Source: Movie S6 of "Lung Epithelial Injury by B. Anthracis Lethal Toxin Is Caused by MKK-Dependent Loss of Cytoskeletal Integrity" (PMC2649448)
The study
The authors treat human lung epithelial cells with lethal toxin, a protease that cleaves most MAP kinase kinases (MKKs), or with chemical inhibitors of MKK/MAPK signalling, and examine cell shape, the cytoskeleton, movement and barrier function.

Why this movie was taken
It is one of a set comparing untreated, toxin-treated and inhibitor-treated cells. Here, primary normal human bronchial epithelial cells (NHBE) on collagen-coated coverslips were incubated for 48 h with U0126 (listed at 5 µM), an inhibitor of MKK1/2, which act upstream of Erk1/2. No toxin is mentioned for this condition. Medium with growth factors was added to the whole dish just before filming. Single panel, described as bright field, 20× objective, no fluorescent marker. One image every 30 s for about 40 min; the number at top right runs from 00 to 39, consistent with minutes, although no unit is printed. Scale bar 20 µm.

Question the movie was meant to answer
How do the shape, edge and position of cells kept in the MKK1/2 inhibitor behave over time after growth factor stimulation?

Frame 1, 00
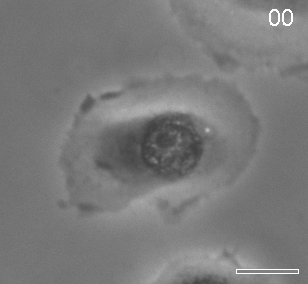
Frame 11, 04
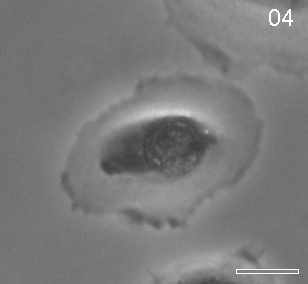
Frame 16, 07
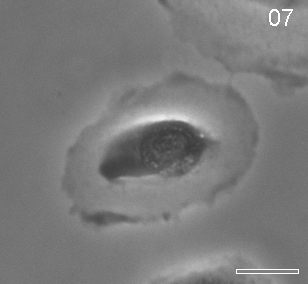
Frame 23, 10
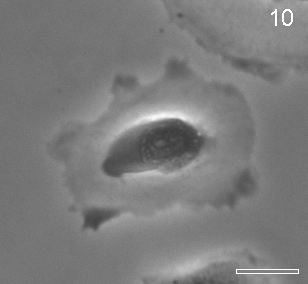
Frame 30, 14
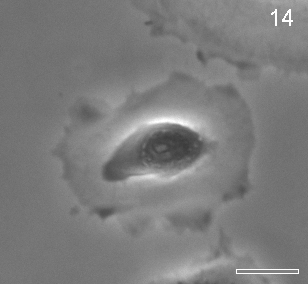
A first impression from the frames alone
Ruffles circulate around the cell mostly in one rotational direction. Seen: dense ruffles repeatedly shift clockwise as viewed. The first upper patches move along the top from the far side toward the nuclear side (about frames 1-10). The lower ridge moves toward the far side (10-21). A second lower ruffle starts nearer the nuclear side and repeats that path (28-44). The far-side fold moves up into the next hollow (28-33), and the upper ruffle moves toward the neighbour (44-55). Activity also passes from the lower clumps to the lower far flank and then to the upper far flank. Established: lateral actin/membrane waves occur in spreading cells and are often explained by excitable Rac/WAVE activity. Inference: the alternation of sites that the notes put down to competition may partly be a slow rotating wave. Without Erk input, it might circulate and not settle into one front. Counter-evidence: at frames 72-81 the next lower ruffle appears on the opposite side of the old ridge, and several lobes arise with no visible precursor. One cell could show this bias by chance.

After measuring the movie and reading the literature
Edge ruffles slide sideways, but do not circulate
In one lung cell kept in an MKK1/2 inhibitor, 9 stretches of protruding edge slid sideways, 7 clockwise and 2 counterclockwise, but none went round the cell and the excess is within chance, so no rotating wave is shown.

An epithelial cell with no settled front can push out its margin anywhere. The question was whether, in this MKK1/2-inhibited bronchial cell, the pushing travels round the edge in one sense.

The tests that the claim needs came out short. Of 9 sideways tracks over 15 degrees, 7 run clockwise and 2 counterclockwise (p=0.18); other thresholds give 5-6 against 1-2. A finer block test finds no bias. None of the 9 goes round the cell: the longest covers 63 degrees. In a map of dark ruffles alone, 8 of 9 events hardly move. Comparison of many cells, with a reporter, could not be run.

What holds is the sideways travel. I traced the margin in all 81 frames, helped by nine hand-drawn key frames, and plotted edge velocity against angle. Twice a lobe begins on the lower right and its shoulder runs about 60 degrees, 23-24 um, to the lower left at 3.0-3.4 um/min (f1-19, f23-42). The upper and left edges also move clockwise; the right flank moves the other way (f14-25). Dark ruffles then park at the lower-left corner for close to 10 minutes or more. Drift, body rotation and frame order do not account for this. In favour of a bias, correlation is clockwise in each third of the movie, and its block surrogate gives p=0.056.

Clockwise circulation appears in 0 of 4 sister movies measured. The triple-inhibitor cell (S5) has 3 counterclockwise tracks on its right and top and 1 clockwise on its left, so they climb on both sides. The toxin cell (S4) has 0:2 and the JNK-inhibitor cell (S8) 1:1, clockwise to counterclockwise. The untreated cell (S3) has only a retracting rear by this measure, which misses thin lobes; S7 was viewed but not measured.

The likeliest account is local sideways spread of protrusion, with a chance or shape-driven excess of one sense. Self-propagating actin assembly and the control of direction are inferred, not tested. A role for lost Erk input is untested here and not favoured: in the nearest paper opened, other cells in a MEK inhibitor protrude as often as before, and Ras-PI3K waves drive protrusion.

The source paper describes large, mobile, randomly oriented protrusions but, in the passages searched, not their travel. Figure 4B shows one still of this cell; Figures 5 and S4 add nothing on direction. What is left as new is small: one further cell type and treatment with measured sideways protrusion tracks.

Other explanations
1. Slow rotating wave round the margin (about 12%). For: clockwise on three sides, 7 of 9 tracks, surrogate p=0.056. Against: 0 of 9 tracks go round, right flank reverses. Needed: many cells; cannot be run.
2. Loss of Erk input causes circulation (about 3%, overlapping with 1). Needed: untreated and washout cells, several each; cannot be run. Against: S8 (JNK inhibitor only) has tracks in both senses; a MEK inhibitor left protrusion frequency unchanged in another cell type. For: untreated S3 shows few dark ruffles and polarizes, though thin lobes were not measured.
3. Sliding of folded membrane, or pull by the neighbour at f44-55 (about 10%). For: parked clumps shrink as folds would, the upper ruffle meets the neighbour. Against: velocity tracks are advancing edge, and the lower ones have no visible contact. Needed: an actin reporter.
4. Drift, cell turning or tracing error as the whole cause (under 3%). The f52-73 and f63-69 tracks may be partly tracing error.

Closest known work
Nearest opened: PMC6220176 (passages). Same: protrusions driven by Ras-PI3K waves, and protrusions continue at similar frequency with MEK inhibitor PD325901. Differs: cancer lines, about 1 h of inhibitor; the passages read give no count of direction along the margin. What is left as new: only the cell type, 48 h U0126, and sideways tracks measured in one cell.
PMC7380942 (passages): periodic propagating Rac/Rho waves. Differs: front to rear in polarized cells.
PMC3305346 (abstract only): curvature waves along Dictyostelium sides at about 35 um/min; other organism and about ten times faster.
PMC6705860 (abstract only): two actin waves in microglia.
Rotating lamellipodium waves and lateral membrane waves in spreading cells are recalled from memory; checks did not retrieve them. A lead, not a test.

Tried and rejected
Contour without key frames: lost faint lobes. Top-hat maps: contaminated by nuclear and halo edges, worst in S3 and S8. Absolute-darkness maps: blind to thin lobes, some background patches in S4, S5 and S8; 1-4 tracks over 15 deg per movie, too few to test. Fine block test: no bias. Tests not run: contour kymographs for S3, S5, S7; nuclear rotation; more cells; actin or WAVE reporter.

